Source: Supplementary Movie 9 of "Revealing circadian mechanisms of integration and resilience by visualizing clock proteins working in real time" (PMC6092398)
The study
The authors use high-speed atomic force microscopy (HS-AFM) to watch single molecules of purified cyanobacterial (Synechococcus elongatus) clock proteins, in particular KaiC, a six-subunit ATPase that phosphorylates and dephosphorylates itself, and its partner KaiA.

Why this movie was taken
It is one of a set showing KaiC alone, without KaiA, in buffer with 2 mM ATP. The protein is wild-type KaiC, 32% phosphorylated. "KaiCI" in the label means that the N-terminal (CI) side faces the probe; in this study that orientation is obtained on bare mica. There is no fluorescent marker: the image is a topographic scan in false colour, dark to orange to white, and brighter means higher. Single panel, 1 frame per second; the printed clock runs from 0 s to about 193 s. Scale bar 3 nm. Related movies show the same sample at 5 frames per second and mutants mimicking other phosphorylation states. Experiments were done at 25–28 °C.

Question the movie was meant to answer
What, if anything, happens to the shape and subunit arrangement of a KaiC hexamer over time in the presence of ATP?

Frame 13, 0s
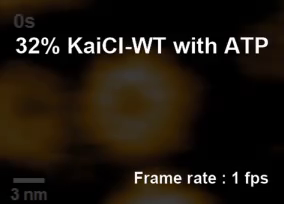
KaiC, the core protein of the cyanobacterial clock, assembles as a hexamer in which each subunit contributes one domain to a CI ring and one to a CII ring stacked on it. From other work, ATP bound at the subunit interfaces holds the hexamer together. CI hydrolyses ATP very slowly and later binds KaiB, while CII adds and removes phosphates on S431 and T432. KaiA pushes CII toward phosphorylation by acting on its C-terminal tails, so without KaiA these hexamers should drift toward dephosphorylation, but over hours. At known rates of roughly 15 ATP per subunit per day, a hexamer would probably complete less than one hydrolysis in these 193 s. The movie therefore asks whether the CI ring stays rigid or flexes while its chemistry is nearly static.

At the start, the central KaiC is an intact, closed ring around a central depression, about 11 nm across at its blurred outer edge, as expected for a hexamer broadened by the probe. The CI rim looks uneven, with a higher arc on one side, but six separate subunits are not resolved, and the title fade dims the heights. Neighbouring particles, one with its own central dip, are probably other hexamers adsorbed on the mica.

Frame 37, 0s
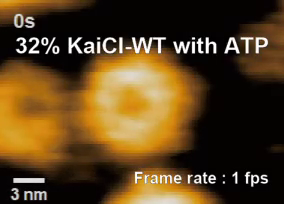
The KaiC hexamer has not changed: the clock still reads 0 s, and the apparent gain in height is only the title fade lifting from the same scan. This frame is therefore the structural baseline.

The CI ring is closed, with no gap between subunits. Its crest is about 5 nm across and highest along one arc, with smaller high patches on both flanks. A single scan cannot tell whether these mark CI domains standing at different heights, a slight tilt of the hexamer on mica, or uneven probe contact. If the high spots move around the ring later, that would favour real flexing over a fixed tilt.

The central depression stays well above the mica, probably because the probe is too blunt to enter the narrow channel through the two stacked rings. The adjacent ring-like particle is lower than this hexamer, which could reflect a different orientation or a less complete assembly.

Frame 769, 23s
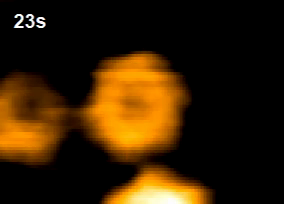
The KaiC hexamer holds together over these 23 s: the CI ring stays closed, no subunit leaves, and the central depression persists throughout. This fits a CI ring with ATP still bound at its subunit interfaces, though nucleotide is not visible here.

The ring's relief is not fixed. The highest arc, at first on the side away from the third, partly visible particle, fades by about 7 s. An equally tall patch then stands on the flank facing the adjacent ring at 9 s, and the side toward the third particle is highest at most times from 13 to 22 s. A fixed tilt alone therefore does not explain it, but domains shifting by small amounts, the hexamer rocking on mica and probe noise all remain possible. The changes do not show a subunit-by-subunit hydrolysis cycle, which would be unexpected at CI's known slow rate.

The whole hexamer reads lower in brief dips, at 7, 13, 18 to 19 and 23 s, and regains height within a second or so of the first three. The adjacent ring dips with it, so a shift in height baseline or probe force is more likely than KaiC compacting.

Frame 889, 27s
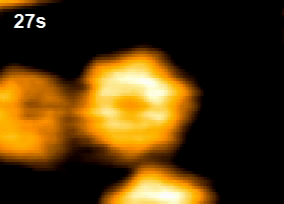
The KaiC hexamer stays assembled, and its outline becomes more angular: corners stand out at 24 s and again at 27 s around a closed CI ring and a persistent central depression. These corners probably reflect individual CI domains at the rim, although six subunits still cannot be counted reliably.

The highest part of the CI ring lies on one side at 24 s, is nearly lost at 25 s, sits on the opposite side at 26 s, and returns to the first side at 27 s. Such switching within a second or two is far faster than the hydrolysis known for CI, and it follows no order around the ring. Small thermal movements of the domains, rocking on mica or uneven probe tracking are better candidates than ATP-driven steps.

The hexamer reads higher at 27 s than at 23 s, but so do the adjacent ring and the material between them, so KaiC has probably not expanded. The adjacent ring's own central dip also becomes shallower, which could be poorer probe entry.

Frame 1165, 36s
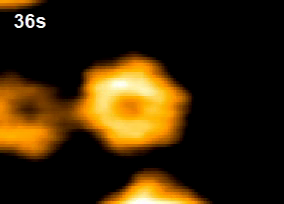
The KaiC hexamer remains intact, and its sixfold build now shows more clearly: by 36 s about six blunt corners surround a closed CI ring. Several corners hold their positions from 27 s onward, so they probably mark individual subunits, and the hexamer has not visibly rotated on the mica.

The height pattern around the CI ring still fluctuates. Patches on the flank facing the adjacent ring rise at 28 s and fade, the rim is nearly even at 33 s, and the arc away from the third, partly visible particle stands highest at 34 s and again at 36 s. Over this interval that side stays high in nearly every scan, so a slight tilt with fluctuations on top of it remains possible. No subunit-by-subunit sequence appears.

By 34–36 s all the particles narrow and low material between them drops from view, while a faint bridge to the adjacent ring remains. This shared change suggests a height-baseline shift, although loosely adsorbed protein could also have left.

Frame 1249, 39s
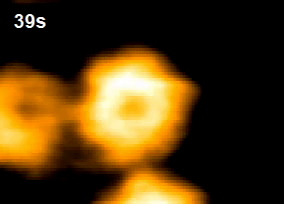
The KaiC hexamer stays assembled, but its CI ring looks different in each one-second scan before recovering an even, closed form. At 37 s the half of the ring away from the adjacent particle flattens, its edge turns ragged and the central depression narrows off-centre. By 38 s the rim is low and almost level, marginally highest toward the gap between the two neighbours. At 39 s the ring stands high all round, tallest again on the side away from the third particle. The brief levelling shows that the relief is not perfectly fixed, but rocking around a preferred tilt, small domain movements or a poorly tracked scan could each explain it. The return within about two seconds again argues against a hydrolysis step.

The corner pointing away from the adjacent ring persists and sharpens at 39 s, so this subunit position has not visibly rotated. Low material between particles reappears from 38 s, making loss of loose protein at 34–36 s less likely than a baseline shift. The adjacent ring also reads higher at 39 s, so the hexamer's apparent growth is probably not swelling.

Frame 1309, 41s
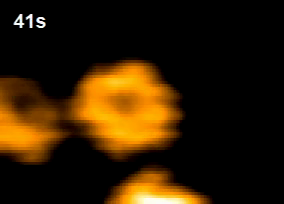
The KaiC hexamer remains assembled, with a closed CI ring and an open central depression, but its high side truly reverses. At 39 s the rim stands tallest away from the third particle; at 40 s it is tallest toward it, and by 41 s the ring is lower and nearly level. This one-second reversal is hard to reconcile with a fixed tilt alone. The high band at 40 s ends abruptly along the scan lines, so a CI domain or the whole hexamer may have moved while being scanned, or the probe may have jumped.

The rim facing away from the adjacent ring splits into two points at 40 s and about three at 41 s. Extra subunits are not plausible in a hexamer, so this is probably a mobile edge or poor probe tracking, and the sharp corner I used as a subunit landmark at 39 s is less reliable than I suggested.

The adjacent ring and the third particle also read lower and narrower by 41 s, so a shared shift in height baseline or probe force explains the drop better than KaiC compacting.

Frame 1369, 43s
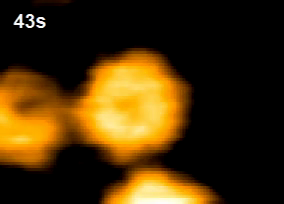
The KaiC hexamer recovers a smooth, closed CI ring within one second. The three points on the rim facing away from the adjacent ring are gone at 42 s, replaced by a single blunt corner. No subunit was lost or gained, so the splitting was a transient, either a mobile edge or, more probably, poor probe tracking. Blunt corners toward and away from the third particle persist through 43 s, so the hexamer has not visibly rotated.

The CI relief keeps shifting without order. Two opposite flanks stand highest at 42 s, then the arc toward the third particle at 43 s, with a second patch beside it. The high side therefore differs again from 39 s, which favours rocking or small domain movements over a fixed tilt. However, the adjacent ring is also highest on that side at 43 s, so a sloping height baseline could contribute.

Rim and central floor rise together, and both neighbours also look higher or broader, so this is probably not KaiC swelling.

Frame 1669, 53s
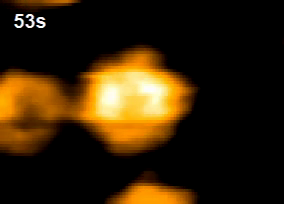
The KaiC hexamer stays assembled for another 10 s, and its CI ring goes through a calm spell before its relief sharpens again. After a high arc on the side away from the third particle at 44 to 45 s, the ring is low and nearly even from 46 to 49 s, still closed around its depression. By 51 s a tall crest covers much of the rim, lowest toward the third particle and the flank between that particle and the side away from the adjacent ring. The adjacent ring rises and broadens at the same time, so much of this gain is probably a shared shift in height baseline or probe force; the one-sided shape of the crest could still come from local domain movement, rocking or probe contact.

The two high patches at 53 s do not show KaiC splitting into halves. The height drops sharply along one scan line that also crosses the adjacent ring, and the third particle reads lower too, pointing to a probe or baseline jump. This probably also exaggerates the protruding corner, whose position has otherwise persisted, so rotation is still not evident.

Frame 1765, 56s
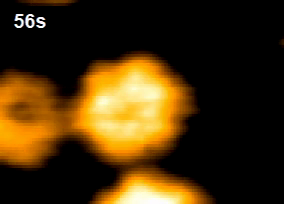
The KaiC hexamer regains a complete, closed CI ring by 54 s, one scan after the abrupt step. The arc toward the third particle is back at nearly the height of the rest of the rim, and the third particle has risen with it. This supports the earlier reading that the two "halves" at 53 s came from a probe or baseline jump.

The CI surface still fluctuates from scan to scan. At 54 s a second shallow dip lies beside the central depression, but it is gone at 55 s, when one patch facing the adjacent ring stands highest. By 56 s several high patches surround an elongated depression. These may be individual CI domains, but they are too uneven to count as six, and no subunit has left. Small domain movements, rocking or probe noise remain possible; the changes show no order around the ring that would suggest sequential ATP hydrolysis.

The corners toward and away from the adjacent ring sharpen and blunt without moving around the ring, so rotation is still not evident.

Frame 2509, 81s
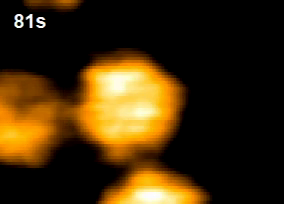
The KaiC hexamer stays assembled for another 25 s, and its CI ring passes through its clearest closed form so far before the relief blurs. At 64 and 68 s an almost continuous rim surrounds a well-opened central depression, so the uneven patches at 56 s were not lasting damage to the ring. The high regions then change again: the arc away from the third particle dominates at 72 s, and a broad tall crest narrows the depression at 76 s.

By 81 s two high patches remain and the depression is no longer distinct. The adjacent ring's dip also loses its closed outline, so poorer probe entry or tracking is more likely than CI domains closing the channel, though local domain movement could contribute.

The blunt corners shift only slightly. Earlier I took such stability as evidence against rotation, but a sixfold ring looks the same after a 60° turn, so a rapid turn of that size cannot be excluded.

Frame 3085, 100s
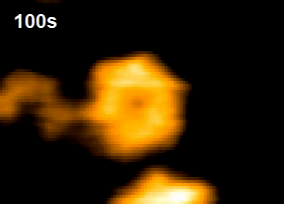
The adjacent ring, not the central KaiC, comes apart in this interval, and it does so over several seconds. Until 87 s its side nearer the third particle was its tallest part. That side is cut short at 88 s, partly returns as a narrower extension at 89 s, is reduced to a detached patch in the streaked scan at 90 s, and is joined to the ring again at 91 s. At 92 s its outer part is streaky, and by 93 s it is gone, leaving an open arc through 100 s. Faint patches lie near the gap at 94, 95 and 98 s.

A baseline shift alone would not remove the taller side and spare the lower one, so protein was probably lost or displaced. The flickering beforehand suggests subunits held loosely for some seconds, and the poor scans at 88 and 90 s suggest that the probe helped dislodge them. Spontaneous release is also possible: KaiC hexamers exchange subunits in bulk over about 4 h without KaiA (PMC1853237), and isolated CI rings are inferred to split into two oligomers after hydrolysis (PMC11957059).

The central hexamer survives the same disturbance: its CI ring is closed at 97 s, and by 100 s the depression is distinct within an angular outline. That recovery supports poor probe entry, rather than channel closure, at 81 s. Its lower rim may be partly a baseline shift, since no subunit is visibly missing.

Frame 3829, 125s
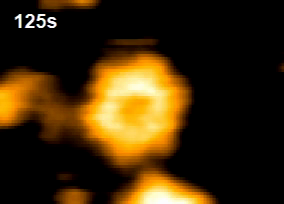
The adjacent assembly stays open over this interval. It remains an arc through 125 s, still lacking the side nearer the third particle even when the central hexamer reads tall. That persistence strengthens the case that protein was lost or displaced rather than hidden by a bad scan. Low patches appear in or near the gap at 102 and 106 s, repeatedly from 111 to 116 s, and again at 123 to 125 s, changing shape and place between scans. These could be loose KaiC subunits sliding on mica, but their identity and origin are unknown.

The central KaiC stays assembled beside it. At 104 and 108 s its outline shows about six blunt corners around a closed CI ring. Scan-line bands cut across it at 109 s and streaks break up much of it at 118 s, but a closed ring is back by 110 to 111 s and a full footprint by 119 s, so these are probably lapses of probe contact rather than subunits leaving. The high arc lies away from the third particle in most scans; it switches toward that particle at 112 s and back by 113 s. The depression blurs at 119 to 120 s but is wide again at 125 s, so CI kept its ring architecture. The reversals follow no order around the ring, so rocking, small domain movements or probe tracking remain better candidates than hydrolysis steps.

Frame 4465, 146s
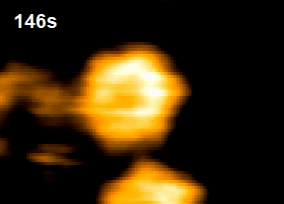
The central KaiC stays a complete hexamer through another disturbed stretch. At 132 s a low band seems to cut off the part of the ring nearest the third particle, and streaks still break up the hexamer and the adjacent arc at 133 and 134 s. The bands follow the scan lines, and a closed CI ring is back by 135 s. Poor probe contact over three scans is therefore far more likely than subunits leaving and rebinding. The ring blurs again at 139 s, then shows a clear rim and open depression at 142 s.

Its highest side switches from facing the adjacent assembly at 142 s to facing away from the third particle at 143 to 144 s, and to the flank away from the adjacent assembly at 146 s. This is consistent with rocking or small domain movements, though a streak across the ring at 146 s leaves tracking error possible.

The adjacent assembly remains an open arc. Low patches on its missing side change shape and place, reaching a streaky form at 146 s. This suggests weakly held, mobile protein, possibly KaiC subunits, but none visibly rejoins to close the ring.

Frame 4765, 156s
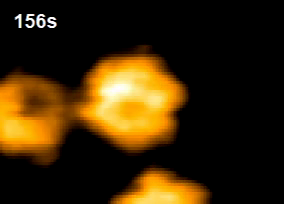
The adjacent assembly, open since about 93 s, regains its missing side. A compact patch sits in the gap at 147 s, nearly closing the ring, but from 148 to 152 s mostly streaky material remains, shifted toward the third particle, and at 153 s it is a small patch outside the ring. The gap is empty at 154 and 155 s, yet at 156 s protein fills it and surrounds a central dip again. The refill therefore takes no more than about a second, and the restored side is the tallest part, as it was before the break.

Displaced KaiC subunits probably slid on the mica and re-docked, though fresh protein from solution could also have landed there; no patch is seen moving into the gap. The tall part starts abruptly along a scan line, so it may have arrived mid-scan, or the probe may have jumped. Later scans must show whether it stays, and subunit number is not resolved.

The central hexamer stays closed, with an even CI rim at 147 s. Its high side then mostly faces away from the third particle, still without a sequential pattern.

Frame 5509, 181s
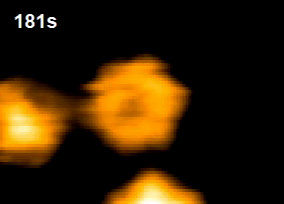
The protein that refilled the gap in the adjacent assembly stays: it is present in every scan through 181 s and remains the tallest part. This makes a probe jump at 156 s unlikely and supports stable re-docking, probably of displaced KaiC subunits, though recruitment from solution is still possible. The refilled side tends to stand taller, relative to the central hexamer, than it did before the break, while the opposite arc is unchanged. The new protein may therefore be seated differently, and a proper re-formed hexamer is uncertain. The central dip is visible at 160 and 172 s but indistinct at 181 s, when the side facing the central KaiC is low.

The central hexamer keeps its closed CI ring, but its relief is persistently one-sided: the side away from the third particle is higher in nearly every scan from 157 to 181 s, with smaller changes on top. A preferred tilt or seating on mica would explain this, although a bias along the slow scan direction could contribute. Tall, streaked scans at 160 and 164 s obscure the depression, probably through poor tracking, but a fairly even rim appears at 176 s. At 181 s the whole ring reads lower, with a clear depression and angular outline, while both neighbours have tall areas. A shared baseline shift therefore explains this drop poorly; changed seating, local domain movement or probe contact could. No subunit is visibly lost.

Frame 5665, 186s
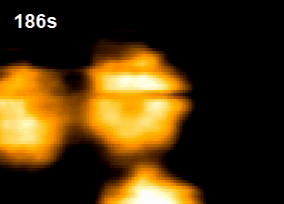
The central KaiC stays a complete hexamer, and the line across it at 186 s is not a split between subunits. One second earlier the CI ring is tall and continuous around an open depression. The dark band then follows the scan direction, and the adjacent assembly's height steps at nearly the same line, so a brief jump of the probe is far more likely than subunits parting.

Before that, the CI relief shifts as it has throughout: one patch facing away from the adjacent assembly at 182 s, an arc away from the third particle at 183 s, then a low, nearly even rim at 184 s. The sharp rise at 185 s is shared by both neighbours and the material between them, which points to a baseline or probe-force change rather than KaiC swelling.

The adjacent assembly keeps its refilled side, still generally its tallest part, which further supports stable re-docking. Its central dip stays indistinct, so a restored hexamer is unproven.

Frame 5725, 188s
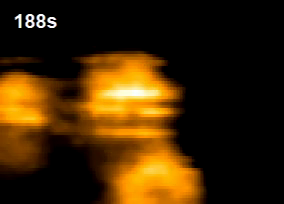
The three KaiC assemblies are disturbed together at 188 s, most probably by the probe, so stable loss of subunits cannot be read from this scan. At 187 s the central hexamer is tallest away from the third particle and still surrounds an off-centre depression, but dark bands along the scan lines cut its flank facing away from the adjacent assembly, so closure there cannot be confirmed. One second later streaks cross the whole hexamer, its half toward the third particle is low, and no complete CI ring can be traced.

The refilled side of the adjacent assembly also falls abruptly to a low patch, with its edge along the scan lines. This could be poor tracking or renewed displacement of weakly held protein; if it stays low, my case for stable re-docking was too strong.

The third particle appears closer to the central hexamer and now reveals a central dip, supporting its identity as another KaiC hexamer. The adjacent assembly's outer edge does not shift the same way, so the third particle may have slid on mica, although a jump partway through the scan could mimic this.

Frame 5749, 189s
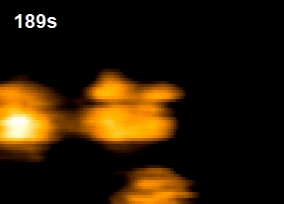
The central KaiC keeps its mass on the mica, but no closed CI ring can be traced. The half toward the third particle, low at 188 s, is now the taller and more continuous part, so its subunits had not left. The far side now reads low and splits into two lobes with no central depression. Since the low and high halves swap within a second and a band along the scan lines cuts off the lobes, poor tracking or the hexamer rocking after the disturbance is more likely than subunits parting.

The adjacent assembly regains a very tall patch, but its outermost side stays low. The drop falls at nearly the same scan line as the central hexamer's sharp edge, suggesting a probe or baseline jump, so renewed loss of the refilled protein remains unproven.

The third particle is back at a wider spacing, without a visible dip, so the slide I suggested at 188 s was probably a scan distortion or a brief, reversible shift.

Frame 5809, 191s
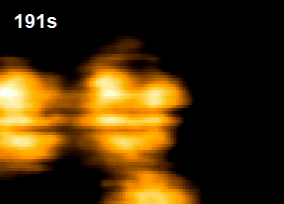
The central KaiC recovers its full footprint by 190 s, so the half that read low and split at 189 s had not shed its subunits. A complete CI rim still cannot be traced. At 191 s two tall lobes stand on the side away from the third particle, roughly where two lobes appeared at 189 s. This recurrence leaves room for real displacement of CI domains there, but the lobes are joined at their bases and do not show the hexamer breaking apart.

The bands across the hexamer continue at nearly the same scan lines through the adjacent assembly, so they report probe instability rather than gaps between subunits. The general rise at 191 s, including faint material around the particles, is probably a baseline or force change, not swelling.

The adjacent assembly's refilled side is prominent again in both scans, so its low reading at 188–189 s was probably not renewed protein loss. That restores support for stable re-docking, though not for a re-formed hexamer.

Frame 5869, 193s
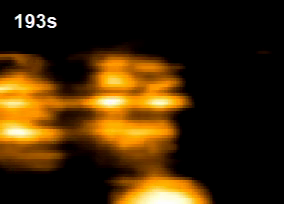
The central KaiC still occupies its full footprint when the recording ends, but its CI ring does not visibly recover from the disturbance that began at 188 s. At 192 s the half toward the third particle is tall and continuous, while the two lobes opposite are lower. By 193 s that half has dropped, and two tall patches sit in one narrow band that continues into the adjacent assembly. Their shared scan lines favour unstable probe tracking over displaced CI domains, although lasting damage to the ring cannot be excluded.

The adjacent assembly keeps protein on its refilled side, but a closed ring is not proven. The third particle rises sharply, probably through a height or force change late in the scan.

Across 193 s, this hexamer kept its subunits as far as the scans resolve, with a clearly closed CI ring recurring until 185 s. Until 187 s its side away from the third particle was the higher one in about four scans out of five, with brief unordered reversals. This fits a preferred tilt or seating, or a scan-direction bias, overlaid by rocking, small thermal movements or probe noise; no ATP-driven cycle is evident.

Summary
KaiC is a hexamer of stacked CI and CII rings. From other work, ATP at the subunit interfaces holds it together, and its chemistry is slow: KaiC alone hydrolyses about 13 ATP per subunit per day (PMC6600144), or roughly 0.2 per hexamer in 193 s. The central hexamer presented a closed CI ring around a central depression at 0 s and 39 s, blurred at 81 s, and showed a closed ring again by 97 s. Its side away from the third particle was higher in about four scans out of five until 187 s, with brief reversals in no order around the ring. A preferred tilt, or a scan-direction bias, overlaid by rocking, small domain movements or probe noise is likelier than hydrolysis steps.

The adjacent assembly, lower from the start, flickered from 88 s and had lost or displaced one side by 93 s, after poor scans at 88 and 90 s. It stayed open until 156 s, when protein refilled the gap within about a second and then mostly remained. The central ring was last clearly closed at 185 s. Disturbed scans from 188 s left it untraceable at 193 s, probably through unstable probe tracking, although damage remains possible.

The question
The movie answers partly. With ATP, the central KaiC kept its ring architecture for about three minutes, with no resolved loss of subunits: closed rings at 0, 39, 68, 108, 142 and 181 s show this. Its CI relief varied, as at 40–43 and 108–113 s, and stayed one-sided from 157 to 181 s, but no ordered rearrangement appeared.

The cause of the variation stays open, because six subunits were never reliably counted, and tracking errors and height shifts recur (53, 118, 132–134, 193 s). A 60° rotation would be invisible. This movie has no comparison without ATP. The companion recordings of the two phosphomimics, AA and DE, also show a lasting central ring with scan-to-scan relief changes, so such changes are not special to this phosphorylation state; one molecule per state cannot show a finer dependence. CII faces away from the probe.

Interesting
First, the adjacent assembly broke around 88–93 s and refilled at 156 s while its neighbour survived. It may have been a weaker hexamer, perhaps in a different phosphorylation or nucleotide state, that re-docked displaced subunits. KaiC hexamers do exchange subunits in bulk over about 4 h without KaiA (PMC1853237), and CI rings are inferred to split into two oligomers after hydrolysis (PMC11957059), so a spontaneous exchange event is possible. I am fairly confident of the loss and refilling, but not of the mechanism; the probe probably helped trigger the break. Varying scan force and comparing hydrolysis-deficient KaiC would test this; differently tagged KaiC in solution could reveal recruitment.

Second, the central hexamer's high side reversed within a second or so, yet usually returned to the side away from the third particle. This could be rocking around a preferred seating. In the companion recording at 5 frames per second, successive scans 0.2 s apart resemble each other no better than scans 1 s apart here, so much of the flicker is probably measurement noise or motion faster than 0.2 s. Confidence is low. Reversed scan direction and cross-linked or hydrolysis-deficient KaiC could separate rocking, tracking error and domain motion.

Third, a faint bridge often joined the central and adjacent assemblies (39, 81, 181 s). CII C-terminal tails could touch along the mica, but probe broadening is at least as likely. Tail-deleted KaiC and sharper probes would test this.

